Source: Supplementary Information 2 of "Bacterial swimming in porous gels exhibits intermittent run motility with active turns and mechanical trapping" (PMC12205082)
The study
The authors film single cells of the soil bacterium Pseudomonas putida KT2440, a rod with a tuft of flagella at one end, swimming in semisolid agar (0.25 % or 0.3 %). They track wild-type cells and two flagellar motor stator mutants (ΔmotAB, ΔmotCD), and analyse speed, direction and displacement.

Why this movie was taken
It appears to be an example of the phase-contrast recordings used for tracking (20x objective, 30 µm above the dish bottom, at the edge of the spreading culture, 20 frames per second). No fluorescent marker is seen. The file has no descriptive caption, so the strain and agar concentration are not certain; wild-type is likely. Single panel, grey-scale. The yellow line is not explained; it is presumably the tracked path of the cell so far. The printed clock runs from 0.00 to 9.35 s, 0.05 s per frame. Scale bar 10 µm.

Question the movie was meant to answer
How do the position, speed and direction of a single bacterium change over time in an agar gel?

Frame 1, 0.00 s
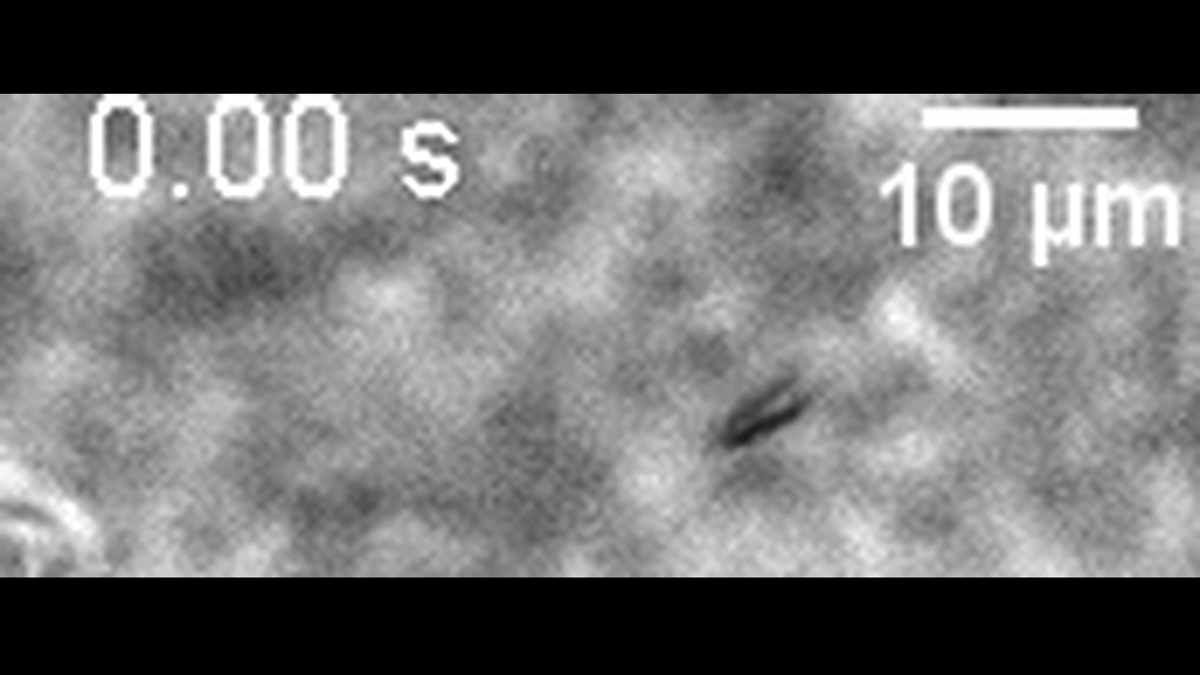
A single Pseudomonas putida cell, a soil bacterium, sits in semisolid agar, a water-filled polymer mesh that both holds and obstructs it. The rod appears as a dark body about 4 to 5 µm long, lying oblique to the long axis of the field. Its fainter parallel edge could be a phase-contrast effect of defocus, or a second cell alongside; one frame cannot decide.

From other work, this species carries a tuft of helical flagella at one pole. Rotary motors turn them, driven by ions flowing through the stator complexes MotAB and MotCD. Depending on rotation direction and filament arrangement, the tuft pushes the body, pulls it, or wraps around it, and reversing the motors lets the cell back out. The flagella are too thin to resolve here, so swimming mode must be inferred from body movement.

In gels, bacteria typically alternate between runs through connected pores and pauses where the mesh blocks them. The recording tests how this cell's speed and heading change in such surroundings. The mottled background probably reflects uneven agar and out-of-focus material, but does not map the pores. No path has been traced yet, so the cell may be swimming or trapped, and its leading pole is unknown.

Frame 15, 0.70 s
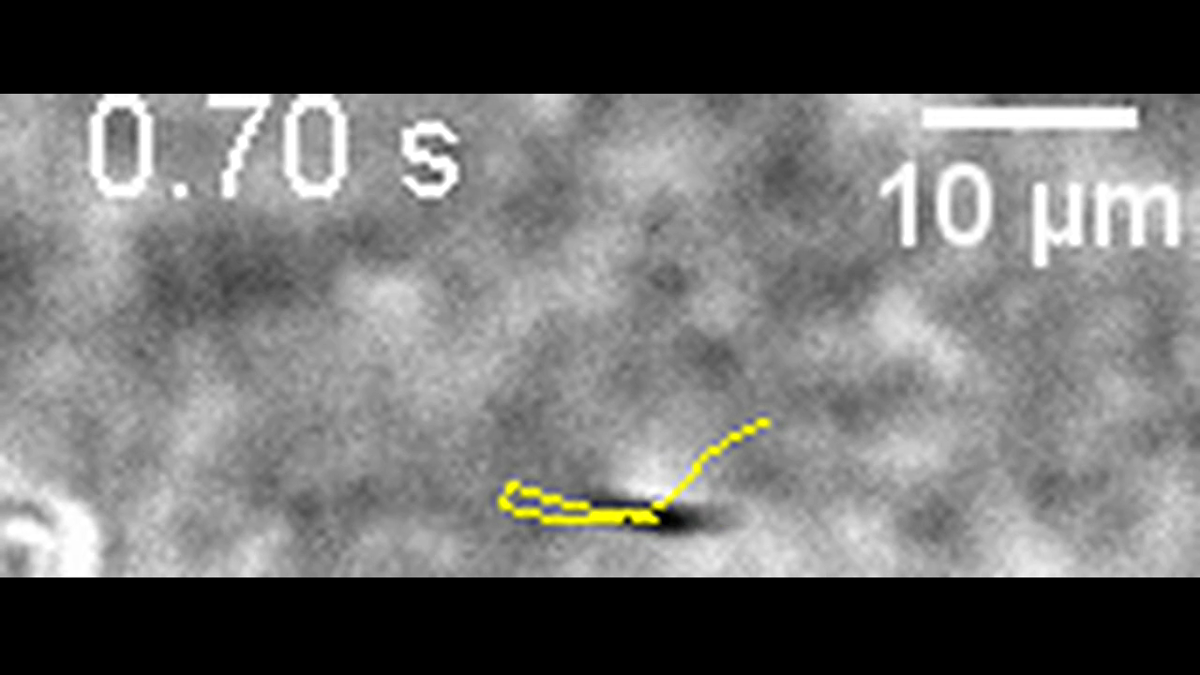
The cell is not trapped: it swims through the gel mostly at 20–40 µm/s, bends its course, then reverses. The body axis turns by about 30° with the path near 0.3 s without a stop, as if the cell were following a curved pore or deflected by agar, though neither is visible.

Between 0.45 and 0.60 s the rod halts and backs out, so its former trailing pole now leads. During the halt the body rocks: its axis swings about 20° one way by 0.50 s, then about 35° the other way by 0.55 s, while its centre moves about 1 µm or less per frame. This rocking is too small for a U-turn and fits a switch in flagellar motor rotation, with the changing thrust or agar contact pivoting the body. Whether agar blocked the cell or the motors switched spontaneously is unclear. By 0.70 s it has run back beside its incoming path, accelerating to about 50–60 µm/s, and its leading end points straight past the earlier bend, so reversal may open a new route.

The two edges noted at the start move together and merge into one dark rod, favouring a single cell changing depth. Which leg is pushed, pulled or wrapped remains unknown.

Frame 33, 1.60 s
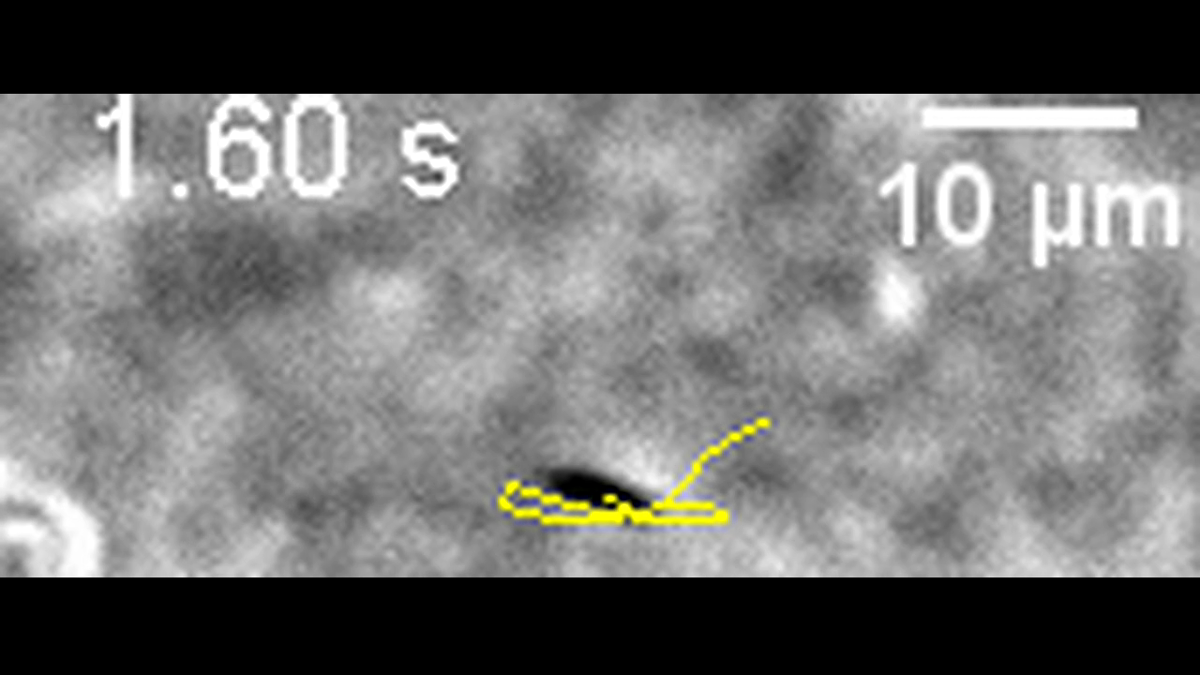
The cell alternates short runs with stalls and reverses a second time, as expected when a swimmer meets obstacles within a few micrometres. It runs about 3 µm beyond the old bend, then barely moves between 0.75 and 1.05 s, with its axis almost steady. By 1.15 s it has backed out nearly 3 µm with the opposite pole leading, too little turning for a U-turn, so another motor switch is likely. The straight route suggested earlier proved short.

The retreat slows, and from about 1.25 to 1.55 s the cell stalls again; between 1.20 and 1.45 s its body swings by roughly 20–25°, mostly by 1.30 s, while its centre hardly shifts. By 1.60 s it advances in the same direction, its leading end angled off the earlier track. This suggests that turning motors or agar contact pivoted the body until it found a passable gap. Alternatively, the pause may reflect the flagellar tuft rearranging, for example between pushing and wrapping. With the filaments and pores unseen, the frames cannot separate these causes.

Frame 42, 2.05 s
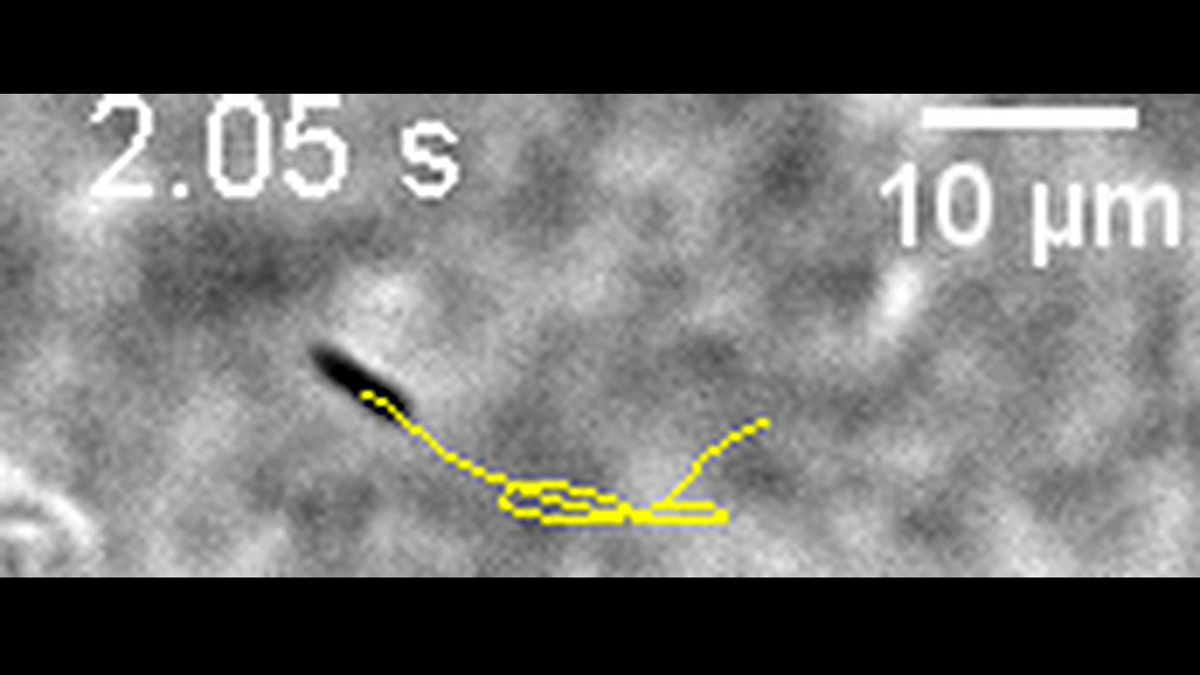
The cell breaks out of the few micrometres it had been shuttling across and advances about 12 µm net in 0.45 s with no reversal, matching its opening run. Two motor switches have put its original leading pole in front again, and by about 1.70 to 1.75 s it passes within roughly a micrometre of the spot where it first halted. This shows how backing out and retrying could free a cell from a blocked pore. An obstacle just beside this route, or at another depth, would fit, but the first reversal may equally have been spontaneous.

Beyond that point the body turns about 40° by 1.90 s, mostly between 1.75 and 1.80 s, with its axis following the path, then swings partly back. Speed falls from roughly 40 to 20 µm/s, although the rod never stops. A narrower or winding passage probably adds drag and steers the body; lower flagellar thrust, or swimming partly out of the focal plane, could also explain the slowing.

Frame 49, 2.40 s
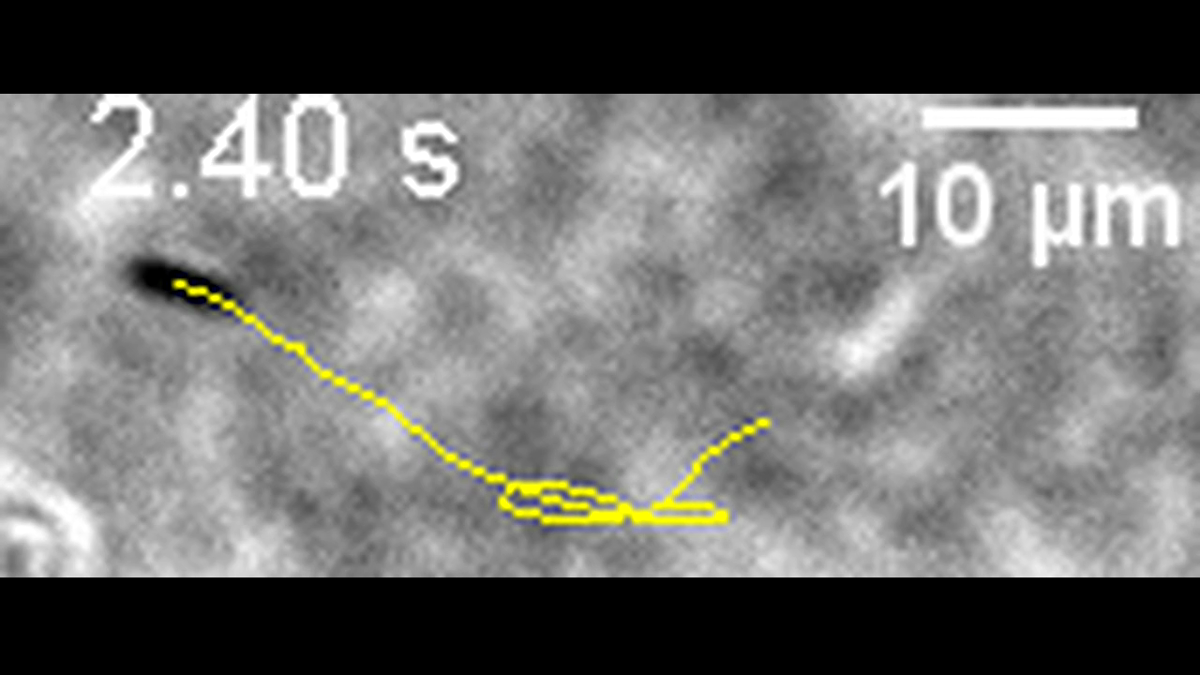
The cell meets another brief hindrance but gets past without reversing, so backing out is not its only way around. It first speeds up to roughly 40–50 µm/s, then slows from 2.10 s and almost stops between 2.15 and 2.25 s. As it slows, its axis swings about 20° off its approach heading. By 2.30 s it has swung back and moved on by 1–2 µm with the same pole leading, and no backward run has occurred.

The turn during arrest suggests that the front met agar while the flagella kept driving, pivoting the body until it slipped by. A short motor pause or rearrangement of the tuft could look similar.

From 2.30 s the cell runs at roughly 40–50 µm/s, its axis turning with the path and its body looking slightly bowed, perhaps through motion blur. This recovery makes a lasting loss of thrust unlikely as the cause of the earlier slowing, favouring local resistance or a passing change in propulsion. Net advance is about 10 µm.

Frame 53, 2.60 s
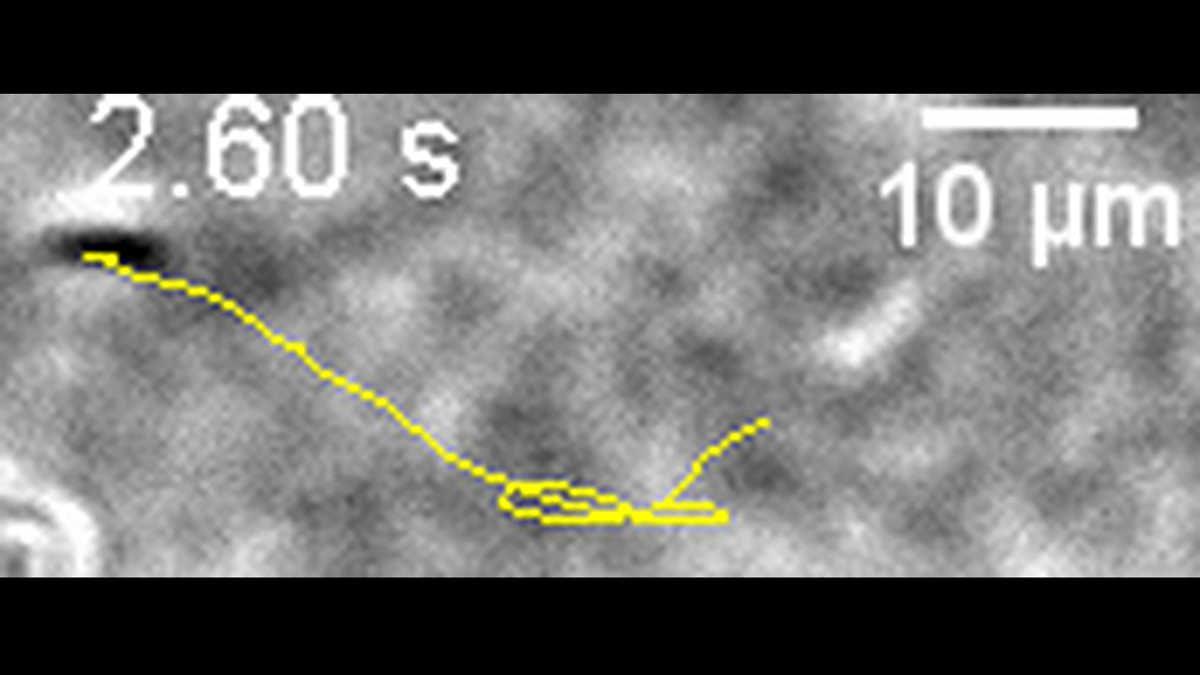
The cell's fast run ends in another halt, and by 2.60 s it appears to be starting its third reversal. It advances at about 40 µm/s until 2.50 s, then moves less than 1 µm in the next 0.05 s. While slowing, its axis turns about 10° away from the path, less than at the 2.15 s hindrance, so the front may have met agar while the flagella kept driving.

This time the cell does not slip past. Between 2.55 and 2.60 s its centre shifts back by roughly 1.5 µm and its axis swings the other way by about 25°. The rear pole moves most, swinging off the incoming track, while the front pole also draws back. A switch in motor rotation, pulling the body out with the rear now leading, would explain this. Because the backward shift rests on one frame, elastic recoil from the agar remains possible. Brightening beside the rod may also mean a change in depth or tilt.

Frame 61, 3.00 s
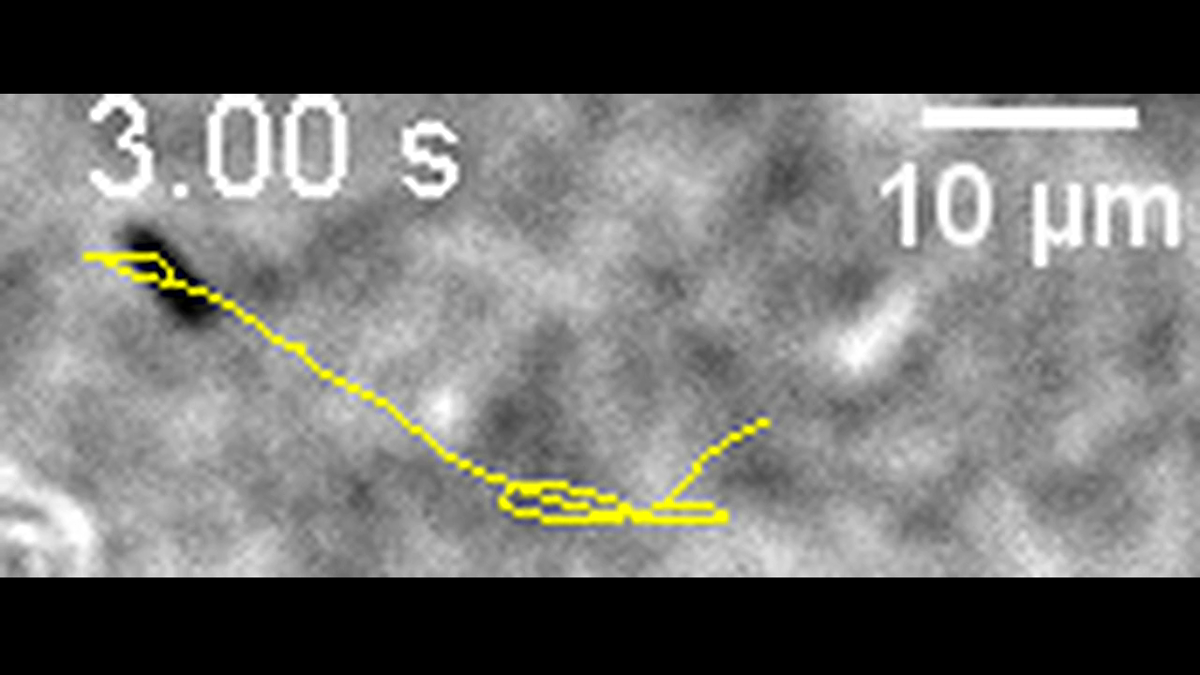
The cell completes its third reversal, then stalls and reorients. Between 2.60 and 2.65 s it backs out nearly 2 µm more at roughly 40 µm/s, with the former rear pole leading. This continued retreat makes pivoting around a lodged front pole or brief recoil unlikely, favouring a switch in flagellar motor rotation.

From 2.65 to 2.95 s the cell's centre moves less than 1 µm while its body keeps turning. The axis rocks back about 20° by 2.75 s, then swings about 40° the other way by 3.00 s, mostly by a sweep of the new leading pole across the incoming track. As after the second reversal, backing out is followed by a stalled pivot, probably from flagellar thrust against agar, though tuft rearrangement or snagged filaments could also contribute. The steady later swing argues against purely thermal jitter.

By 3.00 s the centre has crept forward about 0.7 µm, with the leading end angled off the incoming path. This could be a new escape attempt, but it is not yet a run.

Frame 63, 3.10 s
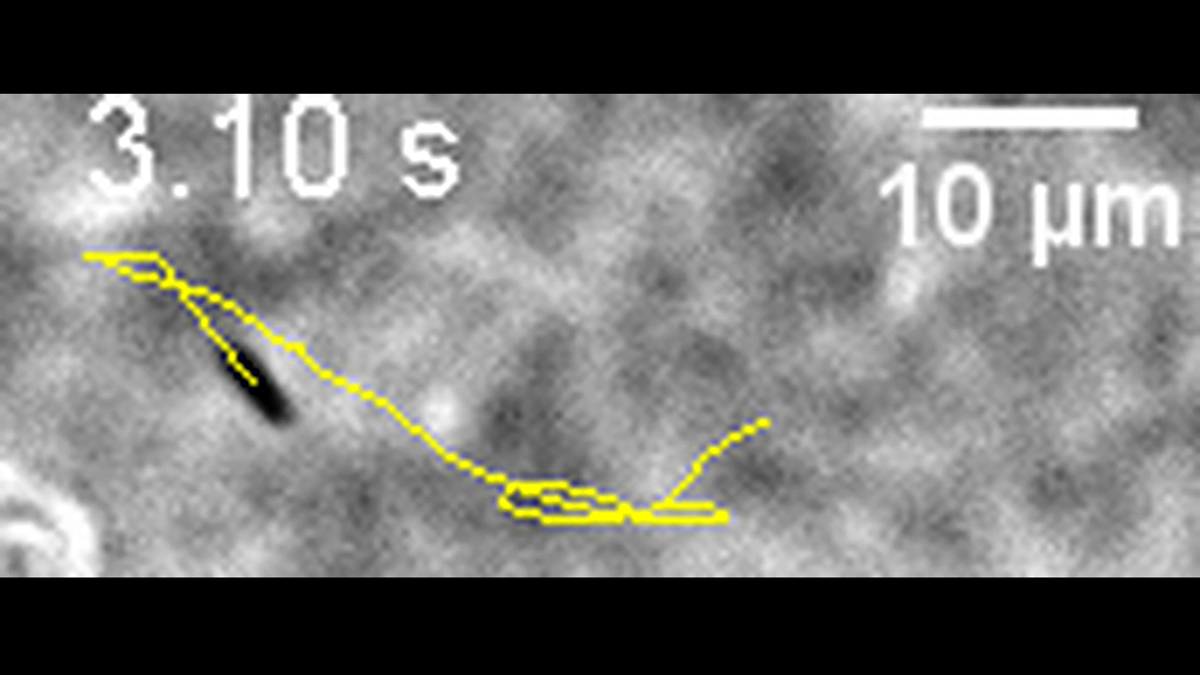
The cell turns its stalled pivot into a true run, the escape attempt suspected at 3.00 s. It covers about 6 µm in 0.1 s, or roughly 50–70 µm/s, its fastest stretch so far, with the former rear pole still leading. The rod looks stretched at 3.05 s, as motion blur would make it.

The run follows the axis set during the stall: the body turns only a few degrees more, and the new path leaves the incoming track by about 20°, so that by 3.10 s the cell is some 2 µm to one side. Reversal plus pivoting has therefore sent it onto a fresh route rather than back along its old one.

The near-instant start suggests the flagella were already delivering thrust when an obstruction cleared, although completion of a tuft rearrangement would look the same. Such speed implies little local resistance, probably an open pore, but whether the tuft pushes, pulls or wraps remains unresolved.

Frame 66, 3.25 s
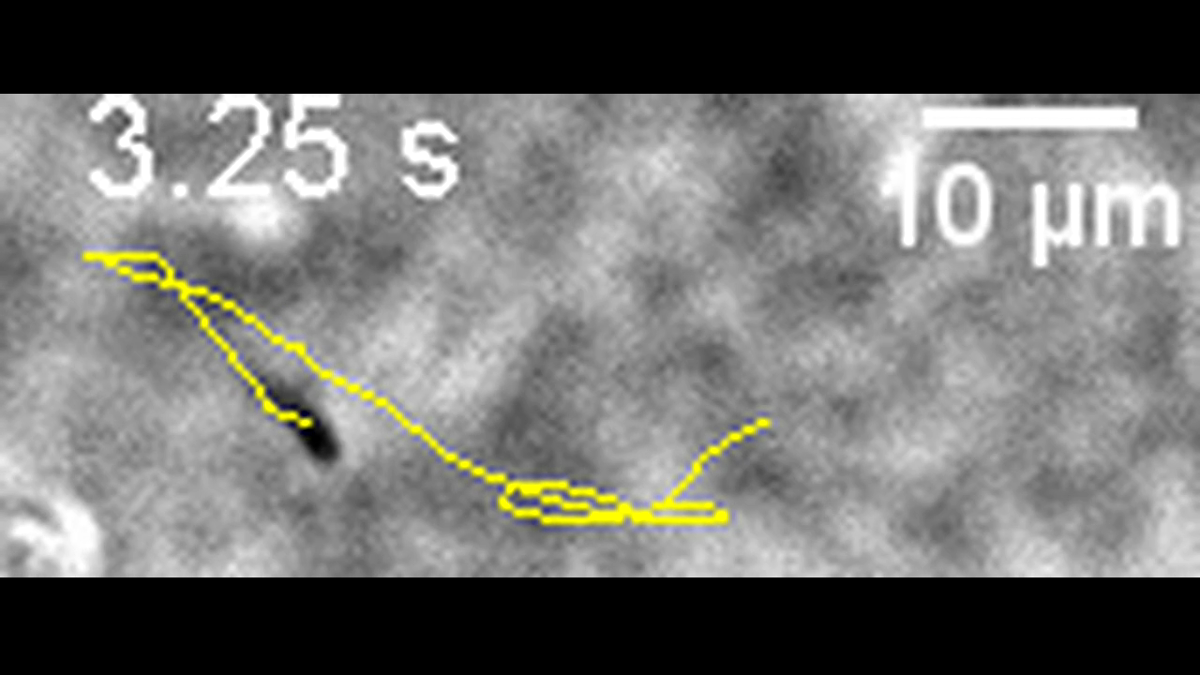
The cell's fast run is cut short after a few micrometres, and it meets the hindrance with a sidestep rather than a fourth reversal. It slows to about 30 µm/s by 3.15 s and then stays put until 3.20 s, so the open stretch inferred earlier was short. By 3.25 s the same pole still leads and the cell has moved almost 2 µm, again at 30–35 µm/s.

The body hardly rotates, unlike in the earlier stalls with pivoting. Its centre instead shifts obliquely, about 30° off the body axis, back toward its old track. A free-swimming rod moves mainly along its axis, so this displacement suggests that agar at the front or flank deflected the cell while its flagella kept pushing or pulling. A quick steer out and back between frames would look similar. One step does not show that the way is clear.

The rod looks kinked at 3.25 s, but bacterial walls are stiff, so motion blur or tilt in depth is likelier than true bending.

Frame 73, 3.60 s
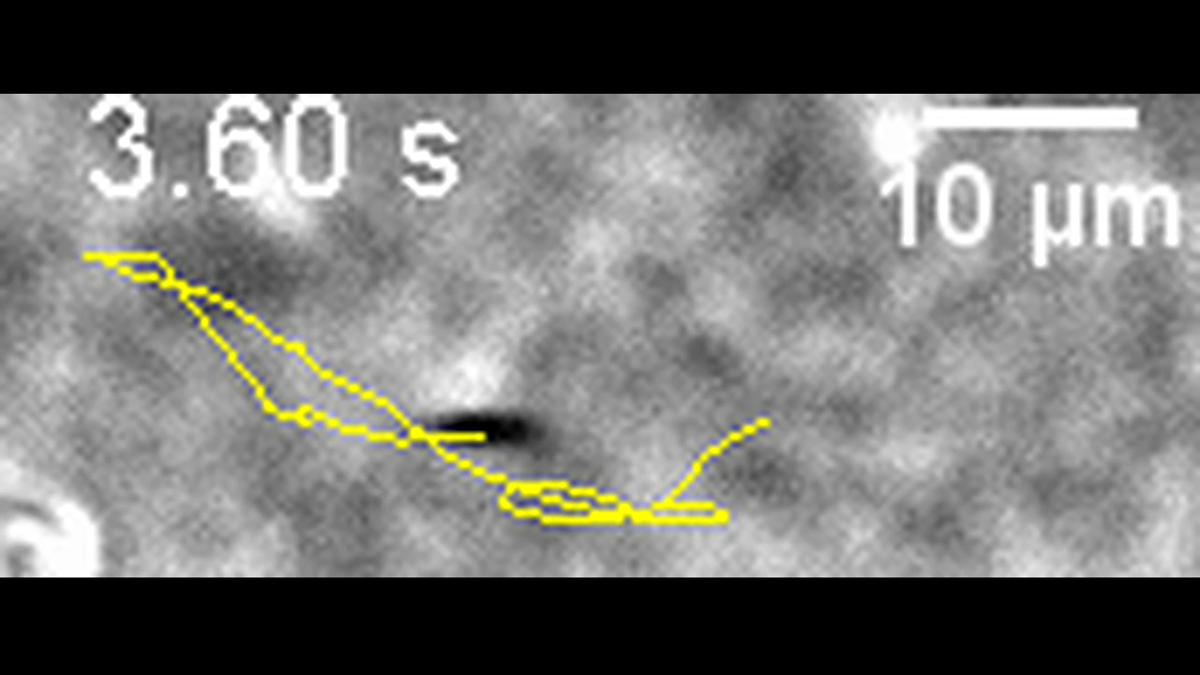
The cell escapes by turning its body in two steps, with no sustained reversal and the same pole leading. The sidestep at 3.25 s had not cleared the hindrance: by 3.30 s the cell has slipped back just under 1 µm. That may be elastic recoil from the agar; two motor switches within 0.1 s are possible but unsupported. The rod looks straight again, so the kink was not lasting.

By 3.35 s the body has swung about 20° and it then runs at roughly 30–50 µm/s, but it slows after 3.40 s and stands almost still between 3.45 and 3.50 s. The axis turns another 15° or so, mostly after 3.50 s, before the cell surges at about 70 µm/s along the new heading. This again fits continued flagellar thrust pivoting the body against agar, though tuft rearrangement could contribute.

The cell crosses its old path at about 35–40° instead of rejoining it, suggesting connected pores, or routes at different depths.

